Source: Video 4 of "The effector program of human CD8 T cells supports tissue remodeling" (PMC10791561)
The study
The authors test what activated human CD8 T cells, and the soluble factors they release, do to other human cells, using wound healing assays, tumor spheroids and primary organoids.

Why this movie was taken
It is the treated condition of an organoid assay. Human bile duct organoids (extrahepatic cholangiocyte organoids, ECO, grown from gallbladder tissue and containing tissue stem cells) were dissociated, 20 organoids per well, and cultured in matrigel in a 48-well plate. Cell-free supernatant (SN) from 200,000 activated blood CD8 T cells was added, diluted 1:8 in organoid medium with growth factors; no T cells were added. Video 3 is the "ECO only" control. The T cell donor is not stated. Single panel, bright-field, no fluorescent marker; merged z-stacks from a live-cell imager. Printed clock: 0 to 4 d 23 h 42 min. Methods say scans every 8 h, but the file has about 25 distinct frames, so the interval is unsure. Field 6.33 x 5.66 mm; scale bar about 1.7 mm. Playback 2 pictures per second.

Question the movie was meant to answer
What happens to the number and size of organoids over five days in medium containing CD8 T cell supernatant?

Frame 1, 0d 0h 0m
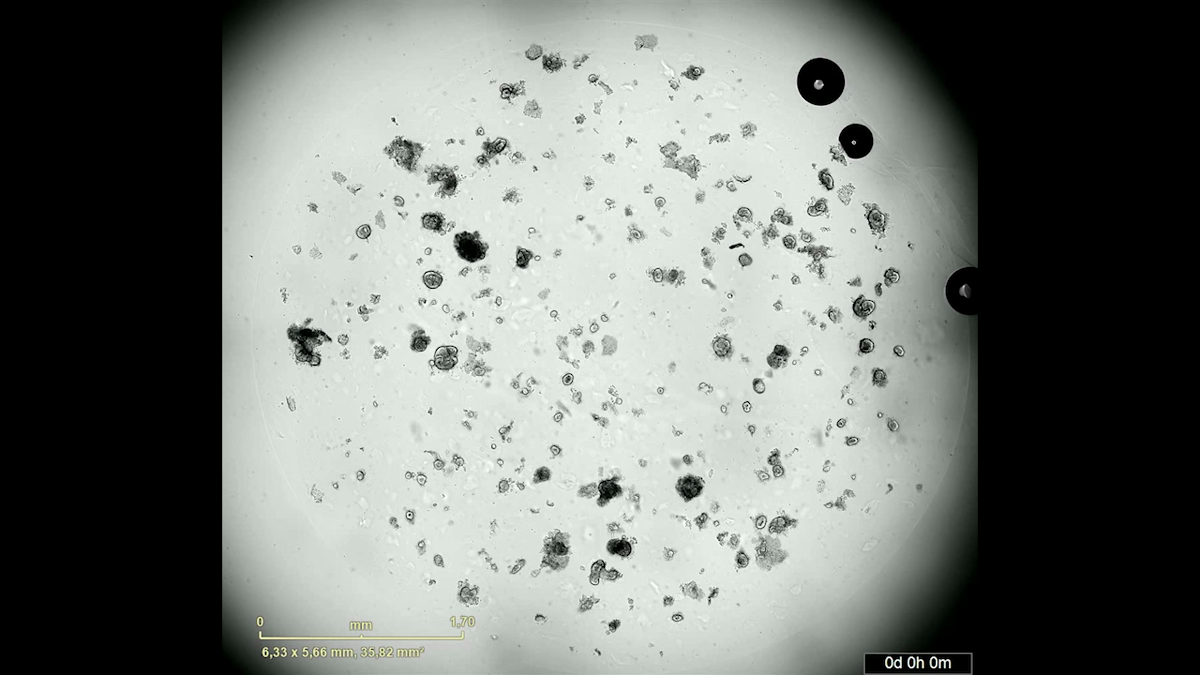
Human gallbladder cholangiocytes, including tissue stem cells, are beginning to rebuild organoids from broken epithelium. In culture, these cells normally form a polarised layer around a closed lumen, with their basal side toward the matrigel. Growth factors sustain division, and ion transport draws water into the lumen, so a cyst enlarges by both adding cells and filling with fluid. The experiment asks whether soluble products of activated CD8 T cells alter this regrowth. With no T cells present, contact-dependent killing is excluded. The supernatant probably carries both growth-promoting factors and cytokines such as IFN-γ and TNF that can harm epithelium, so either outcome is plausible.

The epithelium is now fragmented: well over a hundred pieces lie scattered through the gel, although only about 20 organoids were dissociated per well. Some pieces have already closed, or never opened, and appear as small rings, mostly about 70–200 µm across, with a thin or folded wall around a small lumen. Others are ragged sheets and clumps, and a few dense masses near 250 µm are probably collapsed organoids or packed cells and debris. Bright-field cannot show which are viable. The smooth black discs are air bubbles, not organoids. This is the baseline, so no supernatant effect can be read yet.

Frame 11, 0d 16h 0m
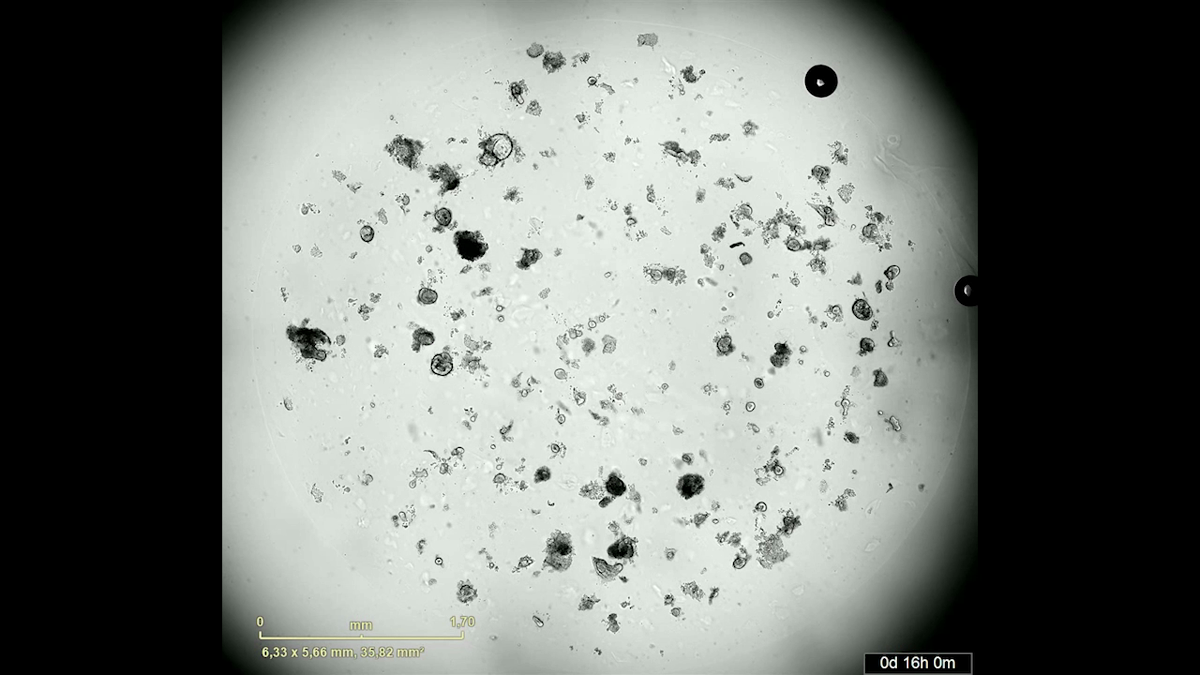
The cholangiocyte fragments are reorganising, but few are growing yet. In one cluster, a closed cyst has inflated into a clear, thin-walled ring about 200 µm or more across, visibly wider than at the start. Such swelling within 16 h probably reflects fluid secretion into a sealed lumen more than cell division. A folded organoid near the well edge sagged into a notched, crescent-like shape by 8 h and was round again by 16 h, suggesting that its wall leaked or contracted, then resealed and refilled. A lobed cyst on the opposite side has also become rounder.

Other organoids are failing or shedding: several former rings are now ragged, with loose granules scattered around them, probably dead or detached cells. Dissociation damage could explain this, as could cytokine injury from the supernatant; without the control alongside, neither loss nor swelling can be attributed to T cell factors. The large dense masses remain largely unchanged.

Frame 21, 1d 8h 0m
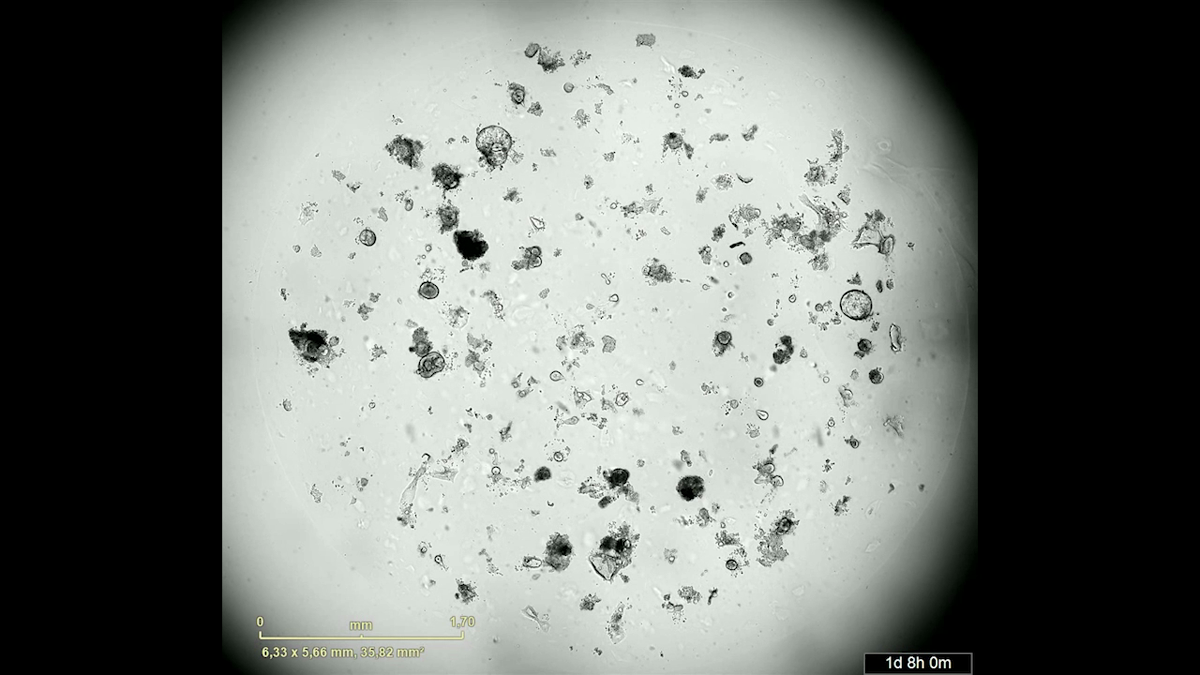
The cholangiocytes are now following two courses: a few sealed cysts inflate, while other fragments spread and pull together. Near the well edge, one organoid widened from about 175 to 215 µm by 1d 0h and about 260 µm by 1d 8h, and its dark, folded interior became a clear lumen. That is more than a threefold gain in volume, probably from fluid secretion unfolding and stretching the wall, with division perhaps adding cells. The cyst inflated earlier had already reached about 300 µm by 1d 0h and then stopped growing, overlapping its smaller neighbour; fusion cannot be judged in a merged stack. A folded sheet beside a dense mass also opened into a lumen about 220 µm wide by 1d 0h, but had creased by 1d 8h, so early filling is easily lost.

In the ragged cluster beside the well edge, cells spread into a thin sheet, and a fine strand briefly reached the neighbouring clump. By 1d 8h the strand was gone and the sheet had drawn into taut, angular folds beside an adjacent cyst, which suggests contractile cells pulling on one another and the gel. A stretched band about 0.5 mm long appeared elsewhere. These could be migrating cholangiocytes or carried-over stromal cells. Most small rings and dense masses changed little, so growth remains confined to a minority.

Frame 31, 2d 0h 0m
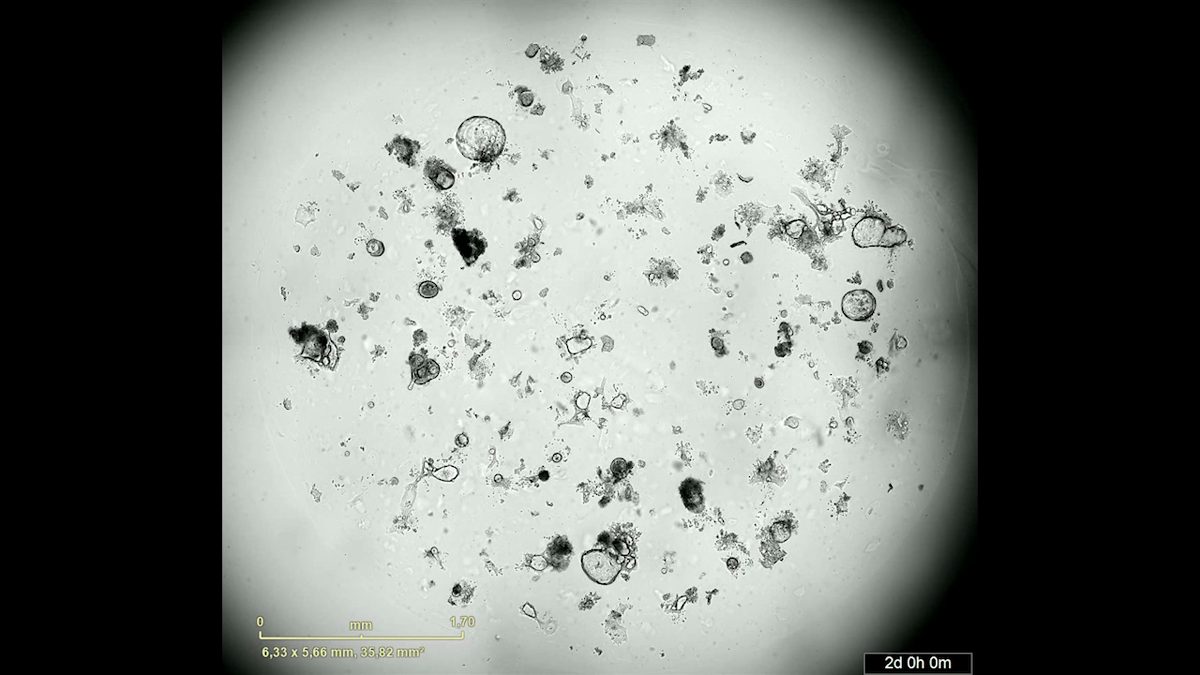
Cholangiocyte sheets are now sealing into hollow cysts, so growth is spreading beyond the few organoids that began closed. Beside the well edge, the angular folds still looked open at 1d 16h, but by 2d 0h they formed a smooth, two-lobed cyst about 450 µm long. Such rapid rounding suggests that the edges joined, tight junctions made the wall watertight, and secreted fluid pushed it outward; division probably contributes too, but cannot be seen. A teardrop-shaped lumen has also formed on the stretched band. This favours cholangiocytes over stromal cells there, although stromal cells could still be mixed in.

Several dense masses now bear clear lumens, so they contain living epithelium. The largest early cyst has reached about 410 µm, and its smaller neighbour is no longer distinct, through fusion or collapse. Expansion is uneven: the 270 µm cyst has nearly stalled, and a small ring near it opened, then became ragged. Without the control, the supernatant's contribution remains unresolved.

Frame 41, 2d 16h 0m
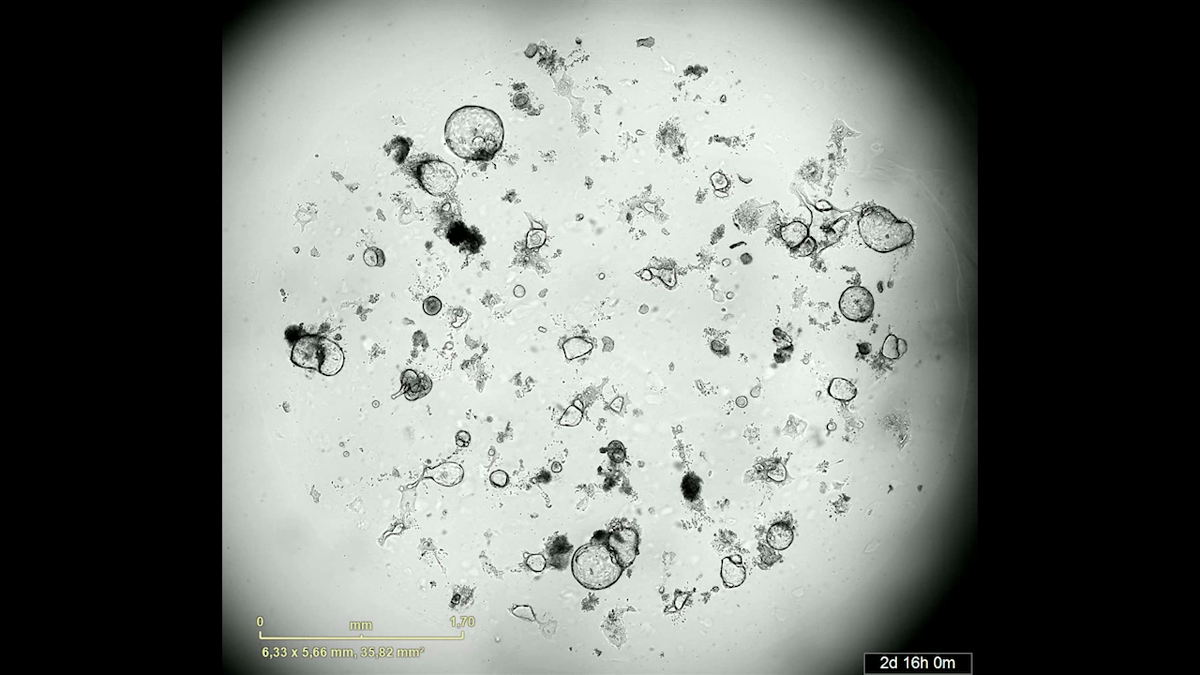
Cholangiocyte fragments are repeating the sheet-to-cyst transition across the well, so cyst number and size are both rising. On a dense mass at the well edge, the epithelium was still taut and angular at 2d 8h; by 2d 16h it was a smooth two-lobed cyst about 450 µm long. A spread cluster nearer the centre likewise formed a closed ring within those 8 h. Slow spreading and folding followed by abrupt rounding fits closure of the epithelium, then fluid pressure tensing its wall.

A lumen on another mass grew from about 200 to 330 µm, and the largest cyst reached about 500 µm. The earlier two-lobed cyst now has one bean-shaped outline, so its lumens have probably joined. Two small rings buckled at 2d 8h and later became larger, clear cysts, consistent with leakage and resealing.

Some rings, including the stalled cyst, barely changed. The supernatant evidently does not block regeneration, but whether it promotes it needs the control.

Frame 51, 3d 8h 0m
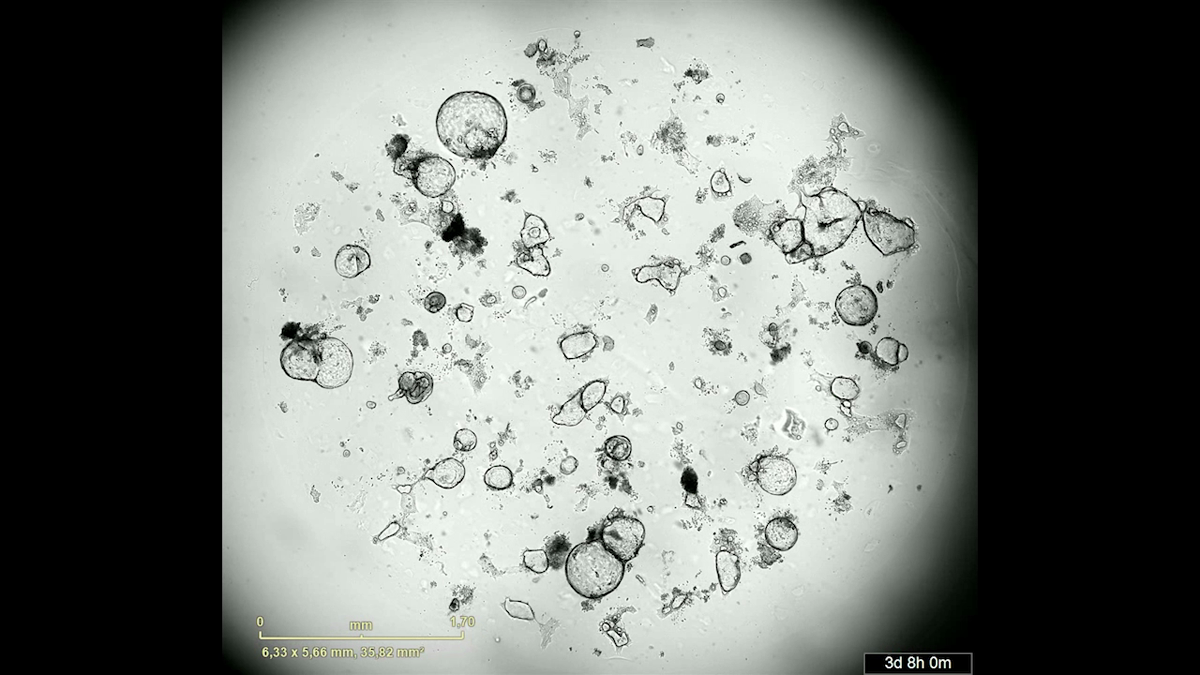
Cholangiocyte regeneration is now accelerating: sheets keep closing into cysts, and most established cysts keep filling. Beside the bean-shaped cyst, the epithelial strands became an angular chamber by 3d 0h, then a bulging lumen about 500 µm across by 3d 8h. The neighbouring small cysts adjoin it, though true fusion is unproven. Two ragged sheets nearer the centre, already hollowing, enlarged their irregular lumens, still puckered where the wall probably remains anchored or under low pressure. At the opposite well edge, the two-lobed organoid on a dense mass lengthened from about 440 to 600 µm as one lobe swelled.

The bean-shaped cyst itself sagged and creased by 3d 0h and is only partly refilled, suggesting leakage or contraction. A small ring buckled at the same time, then swelled from about 175 to 290 µm, consistent with a leak-and-reseal cycle. The largest cyst reached nearly 600 µm, its smooth, enlarging wall probably requiring cell division as well as stretching. The slow-growing cyst has sped up, from about 285 to 340 µm. In a flat sheet beside the new chamber, tiny bubble-like spaces are appearing, possibly early lumens. Some rings near 100 µm remain unchanged, perhaps quiescent or unable to secrete.

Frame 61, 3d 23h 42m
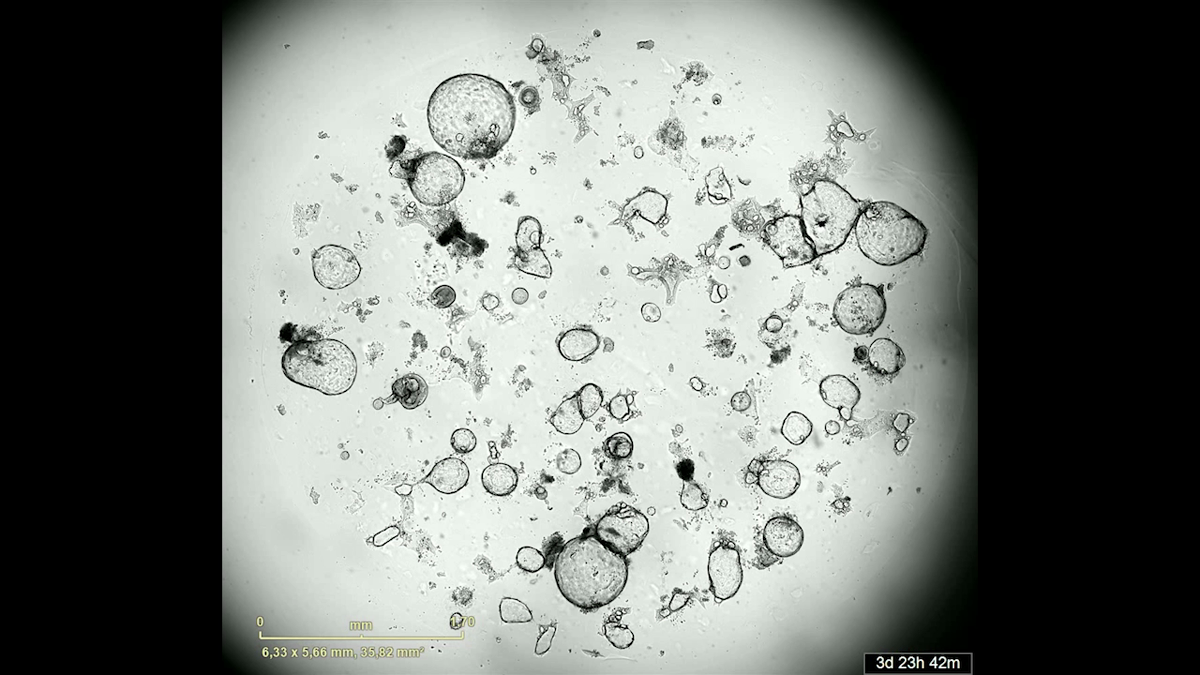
The cholangiocytes are still closing new cysts, while neighbouring lumens merge and fluid pressure is gained, lost and regained. At the well edge opposite the bean-shaped cyst, the two-lobed organoid shrank from about 600 to 525 µm long by 3d 15h 42m, losing roughly a third of its volume as its lobes blended into one outline. By 3d 23h 42m it had refilled to about 615 µm as a single chamber. Its lumens probably joined when the septum ruptured or was remodelled, with some fluid escaping. A smaller paired cyst then lost its dividing wall too.

The creased bean-shaped cyst refilled to almost 600 µm, while the largest cyst grew to about 730 µm. An angular sheet became a notched lumen, then a rounded 250 µm cyst, and a small flat fragment also hollowed out. Spread sheets that have not closed are becoming studded with clear vesicles, suggesting that cholangiocytes can form lumens locally within a flat sheet.

One puckered central lumen enlarged first, then collapsed into a spread, star-shaped sheet. Its wall probably tore or pulled open under tension, since the cells stayed attached rather than breaking into granules. Closure is therefore reversible, although growth continues overall.

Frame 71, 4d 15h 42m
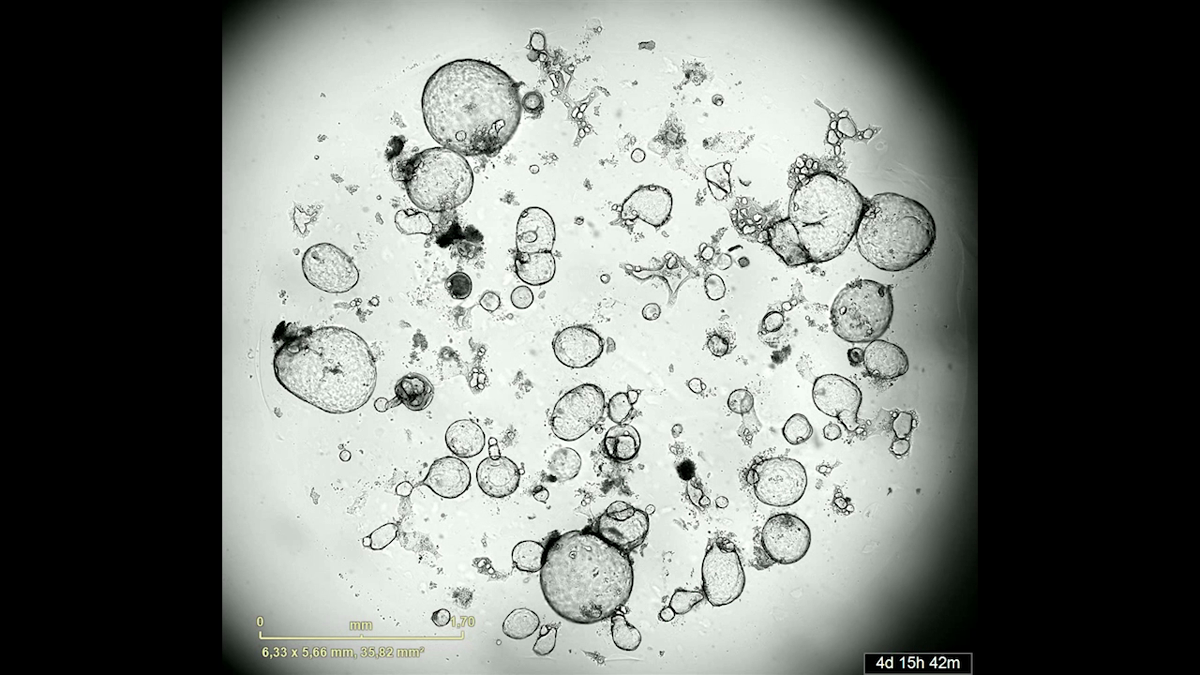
Sealed cholangiocyte cysts are still filling, more neighbouring lumens are joining, and the vesicles in spread sheets are enlarging. The merged organoid at the well edge rounded up from about 615 to 850 µm long, nearly tripling its volume. That much expansion probably needs new cells as well as secretion and stretching. The earlier largest cyst reached about 820 µm, mostly by 4d 7h 42m, then slowed, while another large cyst grew steadily from about 600 to 770 µm.

A paired organoid near the centre lost the thick wall between its chambers by 4d 7h 42m and rounded into one, and a smaller pair nearby did the same. Some septa persist: another two-chambered organoid grew longer and rounder with its dividing wall intact. In the sheets beside the large merged chambers, small vesicles have widened into clear, crowded lumens, so local lumen formation continues without closure of the whole sheet. Another flat sheet became angular, then an oval cyst.

Wall failure continues. One 250 µm cyst swelled to about 325 µm, then fell back, and a ring beneath a dense mass crumpled. Regeneration still outpaces these losses. In the medium-alone well at the same age, sheets mostly stay flat and few clear cysts have formed.

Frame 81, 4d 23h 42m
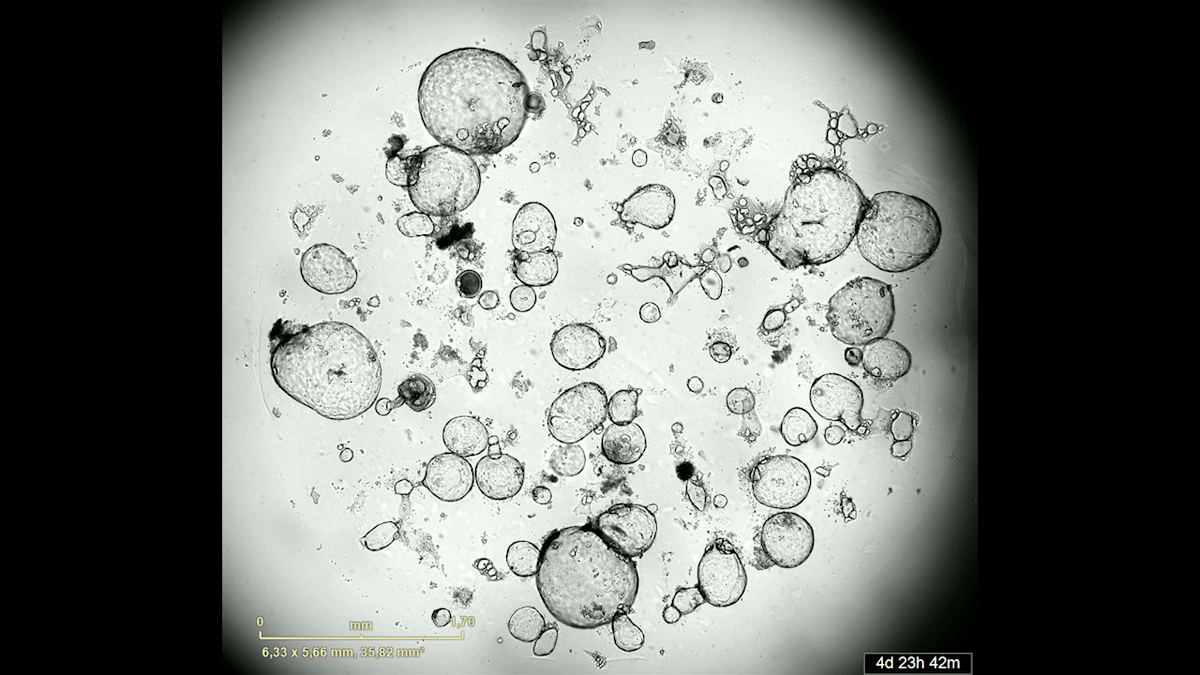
By the end of recording, the cholangiocyte cysts are still filling, and more lumens have joined or refilled. Beside the former bean-shaped cyst, the large chamber has lost the wall separating it from its angular side pocket. The pair now has one smooth outline, so the septum probably ruptured or retracted and pressure equalised. A creased cyst pressed against a large neighbour refilled to about 490 µm long, and a folded central cyst became a smooth sphere of about 370 µm.

The largest cyst resumed growth, from about 820 to 920 µm, a volume gain near 40%. Beside it, a lumen on a dense mass that had sagged at the previous scan refilled to about 270 µm. One small angular lumen shrank, and the star-shaped sheet stayed spread.

Organoids clearly regenerate and enlarge over five days in the supernatant. In the medium-alone well, which began with a similar number of fragments, many sheets have spread thin instead of closing: only about ten cysts exceed 200 µm, the largest just under 500 µm, against about 40 here. T cell factors therefore probably favour closure, filling and growth, but two single wells cannot show how reproducible the effect is or which step it acts on.

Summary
Cholangiocytes rebuild organoids by joining into a sealed epithelium around a lumen. Fluid secretion then probably inflates the cyst, while division supplies new wall. At 0 h, dissociated fragments were small rings, ragged sheets and dense masses. Through 1d 8h, some rings broke down and only a few cysts inflated, while other cells spread and drew into taut folds. From about 2d 0h, sheets closed abruptly into smooth cysts, and lumens emerged from several dense masses. Growth then became widespread: the largest cyst rose from about 500 µm at 2d 16h to 730 µm at 3d 23h 42m and 920 µm at 4d 23h 42m. Repeated buckling and refilling suggests that the walls leaked and resealed. From about 3d 15h, adjoining chambers lost their dividing walls. Small lumens also appeared within flat sheets, as tiny spaces by 3d 8h and clear vesicles from 3d 15h 42m. Losses continued, including a central lumen that collapsed into a star-shaped sheet, but regeneration outpaced them.

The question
In this supernatant, hollow organoids increase in both number and size. At 0 h, few clear cysts reached 200 µm; by rough count, 15–20 exceeded that size at 2d 16h, and about 40 at 4d 23h 42m. The increase is in hollow cysts: total separate pieces fell as fragments died, spread or joined. Merging also adds size while lowering number, and overlap in the merged stack makes counts approximate. The medium-alone control (Video 3) started with a similar number of fragments but ended with only about ten cysts above 200 µm, the largest just under 500 µm, among sheets that had spread thin. The projected area of organoid bodies wider than 200 µm, dense masses included, rose from about 0.4 to 7.1 mm² here and from 0.3 to 1.3 mm² in the control. The factors therefore probably promote cyst formation and growth. This remains one well per condition, bright-field cannot separate division from secretion, and replicates and a supernatant control without T cell activation are needed.

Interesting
1. Cysts buckle and refill, notably between 2d 8h and 3d 23h 42m. Pressure may rupture the wall or open junctions, which then reseal; a switch from secretion to absorption, a normal gallbladder function, or contraction could also deflate a cyst. The shape changes are clear, but leakage is a guess. Faster imaging with fluorescent dextran and a ZO-1 reporter would test it. Removing chloride would be a better block of swelling than a CFTR inhibitor alone: in human gallbladder organoids, full forskolin-induced swelling needs chloride but persisted in a donor with mutant CFTR (PMC9171199).

2. Septa vanish between some chambers but persist in others. The lumens probably join by septum rupture or remodelling; I am fairly confident for the two-lobed organoid at the well edge, which lost about a third of its volume as its lobes blended and then refilled, and less so where cysts overlap. Confocal imaging of membrane-labelled cells with dye injected into one lumen would show whether the chambers connect, and myosin or caspase inhibition could separate contraction from death.

3. Spread sheets become studded with small lumens without first closing as a whole. This could reflect local polarisation, or a different cell state induced by cytokines. The control weakens the second idea, because its spread sheets also hold a few small lumens; what differs most is how often sheets close and inflate. The vesicles are clear, but lumen identity is only probable. Staining for EpCAM, KRT19, vimentin and apical ezrin, in supernatant and control wells, would test both ideas.

